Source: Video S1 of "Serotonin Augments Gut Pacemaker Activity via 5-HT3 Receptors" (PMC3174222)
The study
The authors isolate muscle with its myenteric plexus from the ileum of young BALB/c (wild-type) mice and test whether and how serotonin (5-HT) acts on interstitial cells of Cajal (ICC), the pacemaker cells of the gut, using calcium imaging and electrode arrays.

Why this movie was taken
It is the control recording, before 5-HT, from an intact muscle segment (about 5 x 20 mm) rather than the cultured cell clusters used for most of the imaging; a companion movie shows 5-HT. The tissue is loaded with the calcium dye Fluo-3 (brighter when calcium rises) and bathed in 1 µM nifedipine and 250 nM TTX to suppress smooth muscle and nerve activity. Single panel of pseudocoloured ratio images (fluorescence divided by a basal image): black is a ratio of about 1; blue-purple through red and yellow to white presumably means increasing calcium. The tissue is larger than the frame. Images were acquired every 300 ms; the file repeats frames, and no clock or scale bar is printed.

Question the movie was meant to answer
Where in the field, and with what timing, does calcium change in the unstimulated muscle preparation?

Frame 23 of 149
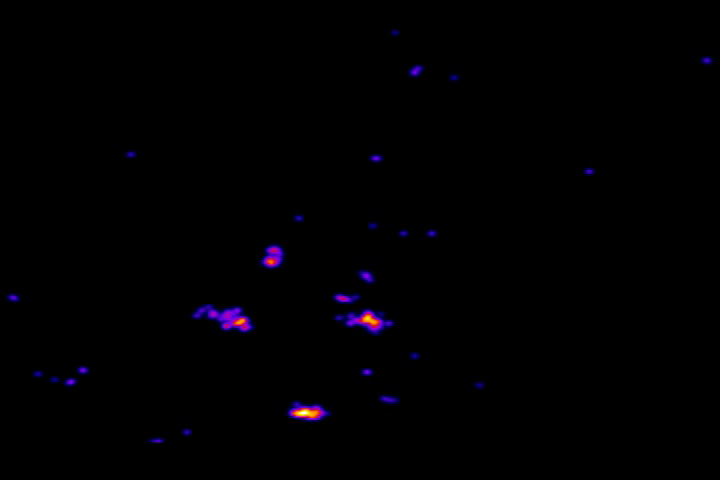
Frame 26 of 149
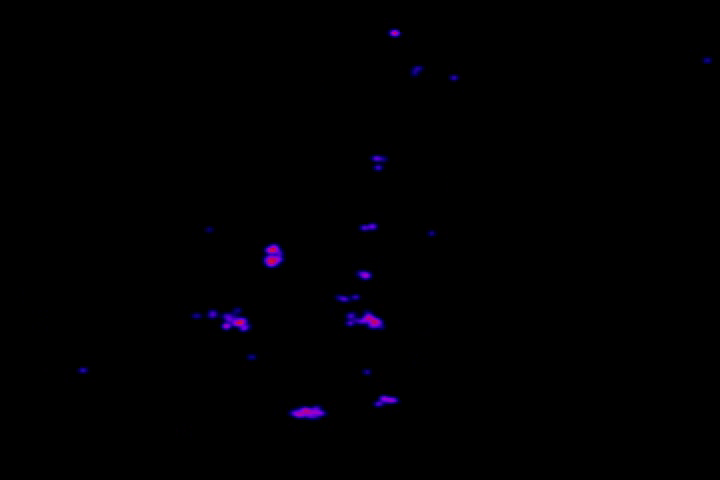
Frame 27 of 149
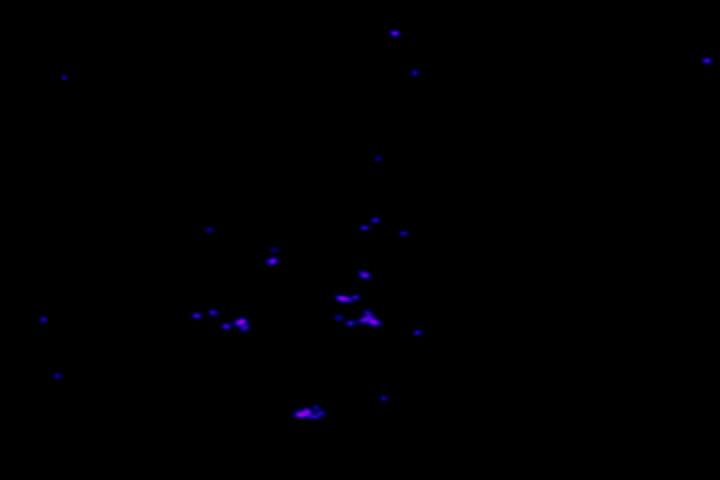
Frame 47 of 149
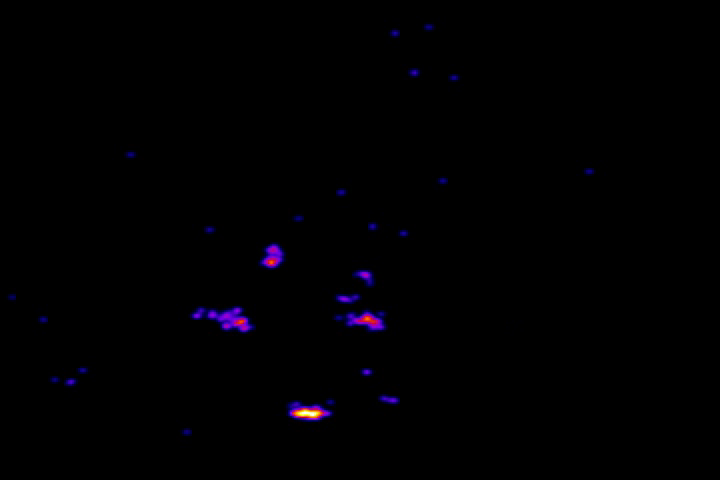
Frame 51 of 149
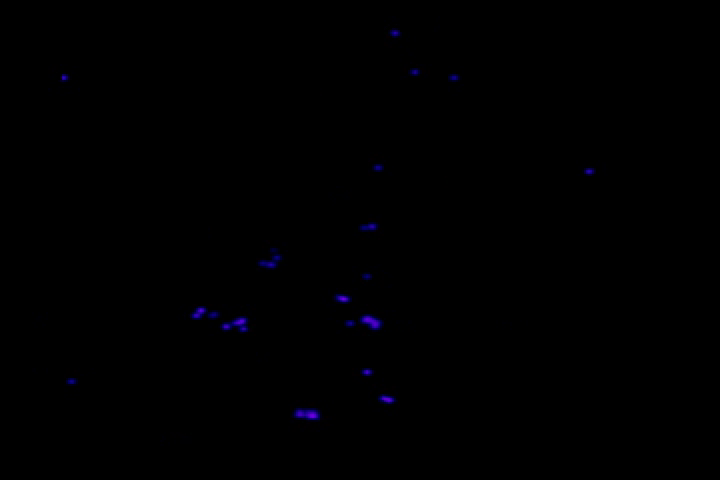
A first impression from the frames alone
A minor site repeatedly fires about one image or more after its close neighbour. Seen: the site is weak or absent when the lower cluster is high (23, 47, 71, 96, 120, 146). It strengthens or holds as that cluster falls (26, 72-74, 98-99, 123, 149). More distant sites, such as the central cluster, are nearly in step with the lower one, so distance alone does not explain the lag. Inference: it may be another cell type or layer (deep muscular plexus ICC, glia, residual muscle), a follower cell with high-resistance coupling, or an ICC that releases calcium slowly.

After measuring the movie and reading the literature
A few gut pacemaker spots light up late
In one piece of mouse gut muscle, a small spot's calcium signal was centred about 0.2 seconds later than that of a bright spot some 30 micrometres away in all 10 complete cycles measured (5 without and 5 with serotonin), for reasons the movies cannot show.

What cannot be settled comes first. The movies hold processed ratio images at 300 ms, with no cell marker and a black background, so neither the cause of the delay nor tissue movement could be tested.

Interstitial cells of Cajal (ICC) pace the gut by rhythmic calcium release. The first reader noticed that a small spot beside a bright cluster in unstimulated ileal muscle seemed to fire late. It does. With repeated frames removed, Video S1 has five complete events about 4.8 s apart. In 5 of 5 the small site is later by centroid (0.38-1.06 images, mean 188 ms), by peak image, and on both rise and fall. A central cluster twice as far from the bright one is almost in step. Equally dim pixels elsewhere are not late. The two signals overlap, though: the site is usually already rising when its neighbour peaks.

Video S2 shows the same field with 5-HT. The site is again later by centroid in 5 of 5 cycles, also after removing saturated pixels. The evidence is less clean for onset, where the lag falls to 0.03 image in one cycle, and the peak image is equal in one of five.

The site is not alone. Dots near (376,160) and (367,372) are late in 5 of 5 cycles in both movies. But four other regions that are late in the control are not consistently late with 5-HT, and the order of 15 non-overlapping regions correlates only weakly between movies (rho 0.49, p = 0.064). I therefore do not claim a fixed order for the whole field. Timing also drifts from left to right in both movies, as a wave would give; the site is later than a plane predicts (0.63 against 0.17, and 0.61 against 0.19 image).

The best reading, an inference, is a repeatable local delay at a few sites in an entrained ICC network. A different cell type or layer, as first proposed, is neither shown nor excluded. Movement remains possible: colon displacement trails ICC calcium by 180 ms, although nifedipine was present.

Fig S1B and C display the late site, but the paper remarks only on active area. Jejunal ICC imaging already describes sites firing asynchronously within about 1 s, and colon imaging describes sequential firing. What remains new is small: three consistently late sites in one field of one tissue, over five cycles per condition.

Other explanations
1. Travelling wave across the field: a partial contributor is likely; as sole cause about 12%. For: lag rises with x in both movies (rho 0.66, p = 0.008; 0.55, p = 0.035), and electrical activity crosses the array over many 200 ms images in other preparations (Figs 5, S3). Against: a plane fitted without the site predicts 0.17 and 0.19 image where 0.63 and 0.61 are seen, residuals 2.5 and 2.0 sd. The site was chosen beforehand for being late, so these residuals are modest evidence. A curved or re-routed wave is not excluded.
2. Another cell type or layer (ICC-DMP, residual muscle, PDGFRa+ cells, glia): about 16%. For: several late dots lie along one column. Against: 1:1 locking, nifedipine and TTX; ICC-DMP transients are described as stochastic. No marker, so not excluded.
3. Movement: about 9%. For: in mouse colon, displacement trails ICC calcium by 180 ms, close to this lag. Against: nifedipine; strong, partly saturated signal under 5-HT. The first reader's own refuting test (lag following displacement) could not be run: the basal image is black, and centroids of thresholded dots (site drifts about 3 px) are a weak substitute.
4. Threshold, repeated frames, codec, readout: about 3%. Against: amplitude-matched pixels in both movies, simulated threshold, repeats dropped, similar image height of both sites.

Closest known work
Nearest: PMC7093646 (opened, passages): mouse jejunal myenteric ICC, GCaMP6f; many sites fire asynchronously within about 1 s in each cycle (27/min), citing Drumm et al. 2017 (not opened, not found in searches). Same: different sites at different times within one small-intestinal pacemaker cycle. Differs: identified cells, faster imaging; no fixed late site in passages read.
PMC7806270 (opened, passages): mouse colon submucosal ICC; multiple firing sites per cell, entrained sequential firing between cells, delays of 56 ms to muscle and 180 ms to displacement. Other organ and layer.
PMC4740389 (opened, passages): coupled-oscillator model; uneven coupling gives phase differences, at whole-intestine scale.
PMC3174222 (source, opened).
Left as new: only that three sites in one field stay late in all 10 cycles, control and 5-HT.

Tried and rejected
Rejected: repeated frames; dimness or threshold; saturation as cause in Video S2; control-only effect; uniqueness of the site. Withdrawn from my first draft: a stable activation order of all sites across the two movies (overlapping windows inflated it). Against a clean delay: in Video S2 the half-maximum onset lag is 0.83, 0.92, 0.23, 0.03, 0.18 image, nearly zero in one cycle, and the peak image is equal in one of five. Event interval is longer in Video S2 (20-22 images against 16), so the two recordings differ in more than amplitude. A false Video S2 peak (frame 33) was dropped. Late comparison sites were picked after seeing the data.

